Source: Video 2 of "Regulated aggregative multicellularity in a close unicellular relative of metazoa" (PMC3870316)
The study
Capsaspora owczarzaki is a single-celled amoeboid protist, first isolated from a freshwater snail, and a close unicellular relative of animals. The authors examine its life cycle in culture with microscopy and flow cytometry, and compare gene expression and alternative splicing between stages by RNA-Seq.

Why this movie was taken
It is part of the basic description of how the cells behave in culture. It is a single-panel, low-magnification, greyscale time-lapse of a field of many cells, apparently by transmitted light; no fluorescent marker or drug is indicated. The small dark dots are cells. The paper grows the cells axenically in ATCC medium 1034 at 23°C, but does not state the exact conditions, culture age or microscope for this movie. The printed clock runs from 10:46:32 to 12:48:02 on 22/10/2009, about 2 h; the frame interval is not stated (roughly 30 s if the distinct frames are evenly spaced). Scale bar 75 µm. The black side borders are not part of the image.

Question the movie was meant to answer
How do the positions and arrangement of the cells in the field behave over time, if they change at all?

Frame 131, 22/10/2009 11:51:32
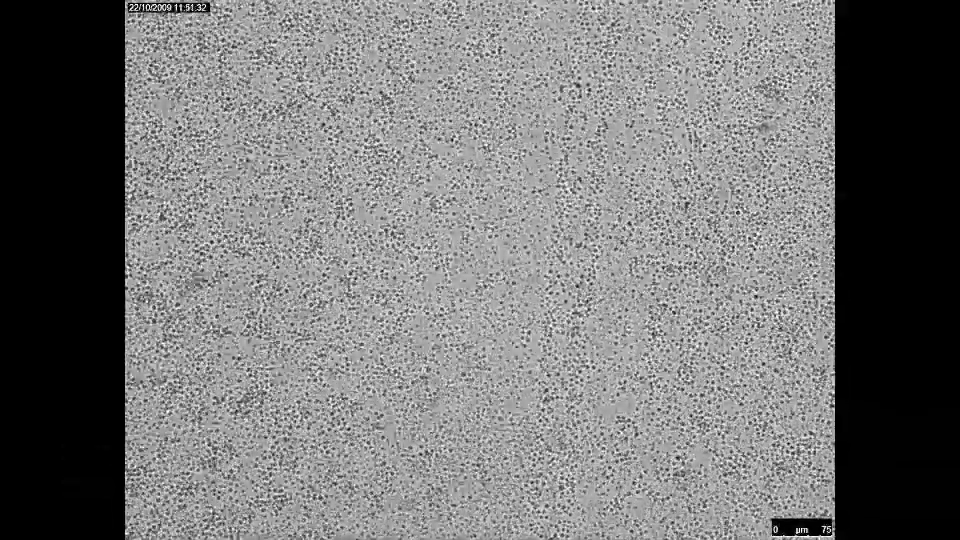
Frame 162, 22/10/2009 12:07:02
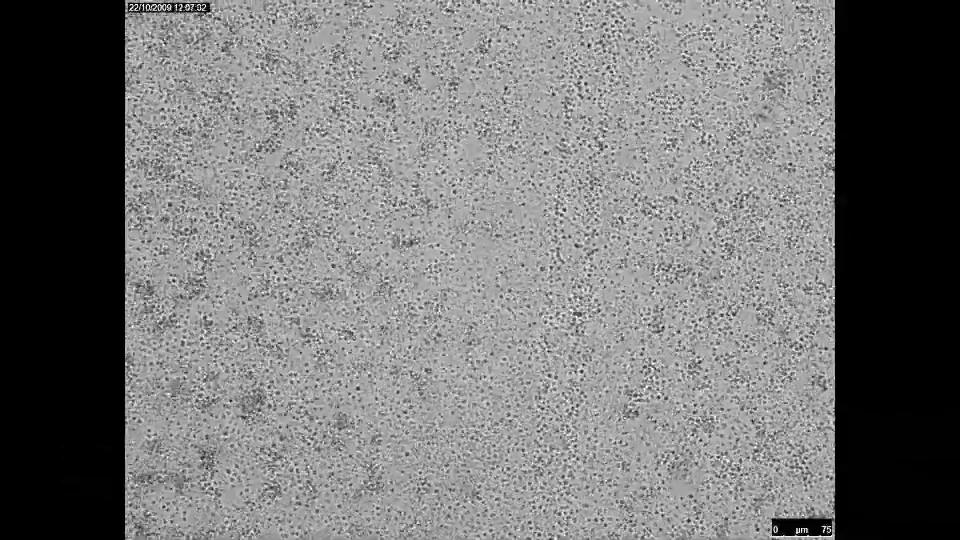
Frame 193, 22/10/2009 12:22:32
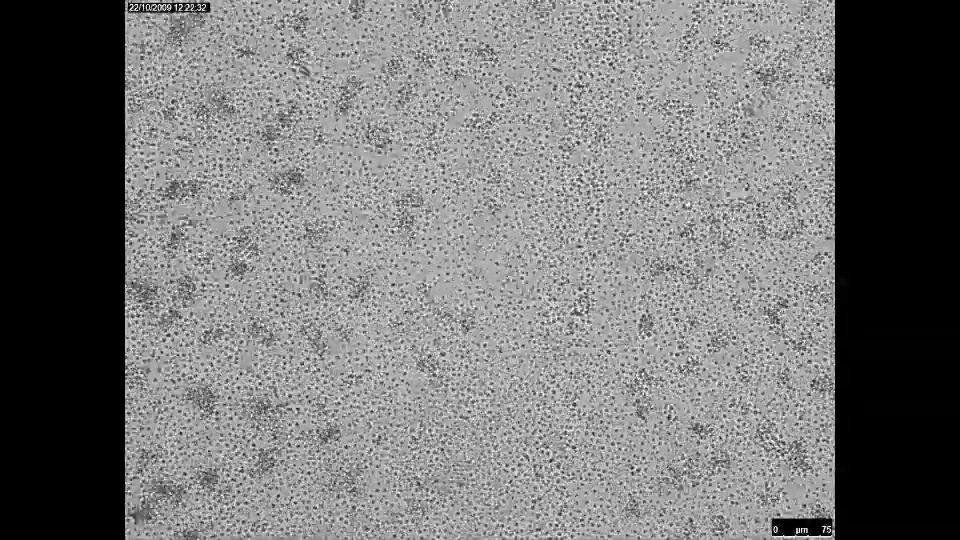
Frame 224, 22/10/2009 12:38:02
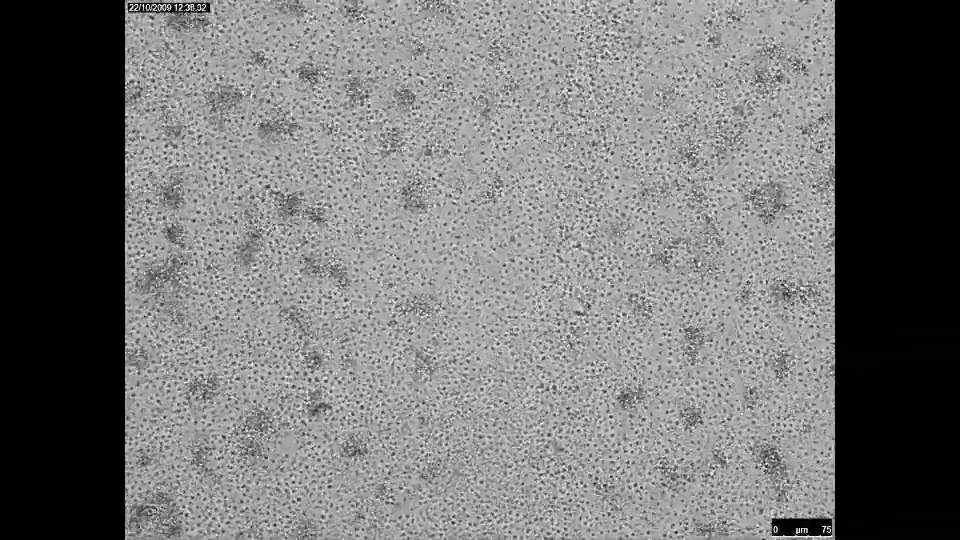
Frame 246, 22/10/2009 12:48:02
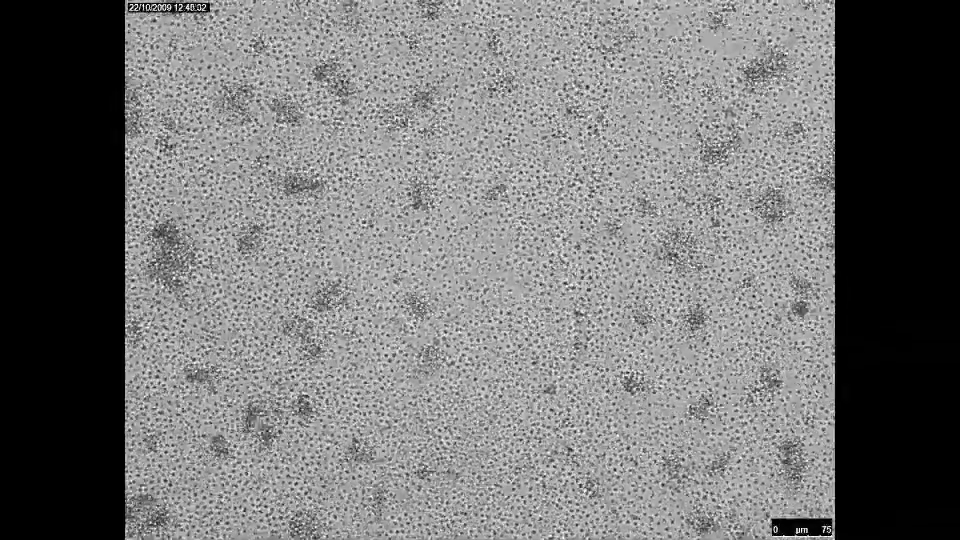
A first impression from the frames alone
Independent single cells gather into many multicellular clumps within about an hour, with no imposed stimulus indicated. Seen: the population is dispersed at 10:46, 11:07 and 11:36. It has scattered persistent foci by 12:07 and dark clumps with apparently overlapping cells by 12:22-12:48. Inference: pre-existing cells come together, rather than clones growing in place. Foci arise in many places within minutes, separate groups visibly merge, and this is probably too fast for division. The background describes a single-celled amoeba and does not predict this. In a close relative of animals, multicellularity by aggregation would be a distinct route from clonal multicellularity and could use the animal-like adhesion genes known from the genome. The movie does not show adhesion molecules or matrix.

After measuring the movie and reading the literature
Single amoebae gather into many clumps
In one crowded field of Capsaspora, a single-celled relative of animals, evenly spread cells collected into about 45 clumps in roughly one hour, far too fast for cell division alone, and this is the main result the paper itself reports.

What this film cannot show comes first: no single cell could be followed into a clump, and there is no test of adhesion, matrix or trigger.

What it does show is clear. In this one field, Capsaspora cells form an almost even carpet for the first hour, then collect into clumps. Clump area stays below 1000 px to frame 121, then climbs to 14534 px at frame 196 and 21067 px at frame 246, ending with 45 clumps, the largest about 3600 um2. Onset is about 11:47 on the crowded left, 11:53 in the sparse middle and 12:05 on the right. Slow drift of about 7 px and slightly falling sharpness cannot make discrete bodies that fuse.

The clumps come from cells already there. Fifteen-fold growth in about 37 minutes means a doubling every ten minutes; the paper's cultures double at most about twice a day. Neighbouring clumps fuse, with 18 merges and no splits in 11 comparisons. The imbalance holds at nine settings, and the same code run backwards finds 18 splits. One large merger can be watched directly.

Some measurements point the other way. Of 372 clump appearances, 64 had no overlapping successor: 39 were still faintly dark, 10 had a clump nearby, and 15 were gone. Large clumps lasted better, with 6 of 165 lost. Small foci may therefore be loose at first. Single cells between clumps thin only slightly, within what video compression could explain.

The other aggregation movie agrees only in part. It begins with clumps already present; dark area grows about two and a half times while clump number stays level, with 12 merges and 4 splits. The close-up movie is not a test.

None of this is new. The paper is titled for aggregative multicellularity and cites this very movie. It already shows mixed-colour clumps, clumps with division blocked, low division in aggregates, attachment and matrix and raised adhesion genes. Later work identifies serum lipids as triggers and reports wild-type aggregates that fuse without fission.

Whether a stimulus was imposed stays open: the Methods induce aggregates by subculture and gentle agitation, while the text says clusters also arise at random; neither is tied to this recording. A density threshold is a weak lead from one field with its middle third out of order.

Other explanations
(1) Clonal growth by division: under 1%. The rate is far too fast, and the paper's mixing and division-block tests exclude it as the way clumps form.
(2) Drift, focus or compression artefact: about 1%. Drift adds up to about 7 px and sharpness falls about 12%, but neither makes discrete dark bodies that fuse, and the baseline was flat for 120 frames.
(3) Passive piling by settling or flow, without adhesion: about 2-3% for this movie. Large clumps persist (159 of 165) and fuse, but no flow test exists; fading small foci fit loose piles too. The paper's matrix images argue against it for mature aggregates.
(4) Trigger: cannot tell; a question of cause, not of whether aggregation occurs. The Methods induce aggregates by 1/250 subculture and 60 rpm agitation, while the text says clusters occur at random in normal culture. Serum lipids were later shown to trigger it.

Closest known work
PMC3870316 (source; opened in part): same organism, movie and conclusion, with the mixing, division-block, microscopy and expression tests the first reader proposed. It does not quantify this movie.
PMC13171883 (opened in part): serum, lipoproteins and zwitterionic lipids induce Capsaspora aggregation, starting within seconds by retraction of filopodia linking cells. Differs: defined trigger; here the trigger is unstated and clumping starts after about an hour of recording.
PMC9170242 (opened in part): 6-day time-lapse on low-adherence plates; wild-type aggregates fuse when close and never undergo fission; a calcium chelator dissociates them. Same merging; differs in surface and timescale.
PMC13366479 (opened in part): aggregation in another filasterean, Ministeria vibrans, with reproducible kinetics; cites Capsaspora aggregation as known. Different species.
PMC3870315 (search listing only): commentary on the source result.
Left as new: only the measured timing and fusion counts for this film.

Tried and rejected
Single-cell depletion as proof of recruitment: counts swing about 10% with compression. First segmentation included the caption bar; repeated above it. Early pre-pattern: darkness up to frame 141 barely predicts final clump positions (correlation 0.01-0.05). Clean density rule for onset: middle third out of order. Tracking artefact behind the merge excess: rejected by time reversal and 9 settings. "Negligible drift", from 12 pairs, was narrowed after 123 pairs summed to about 7 px.

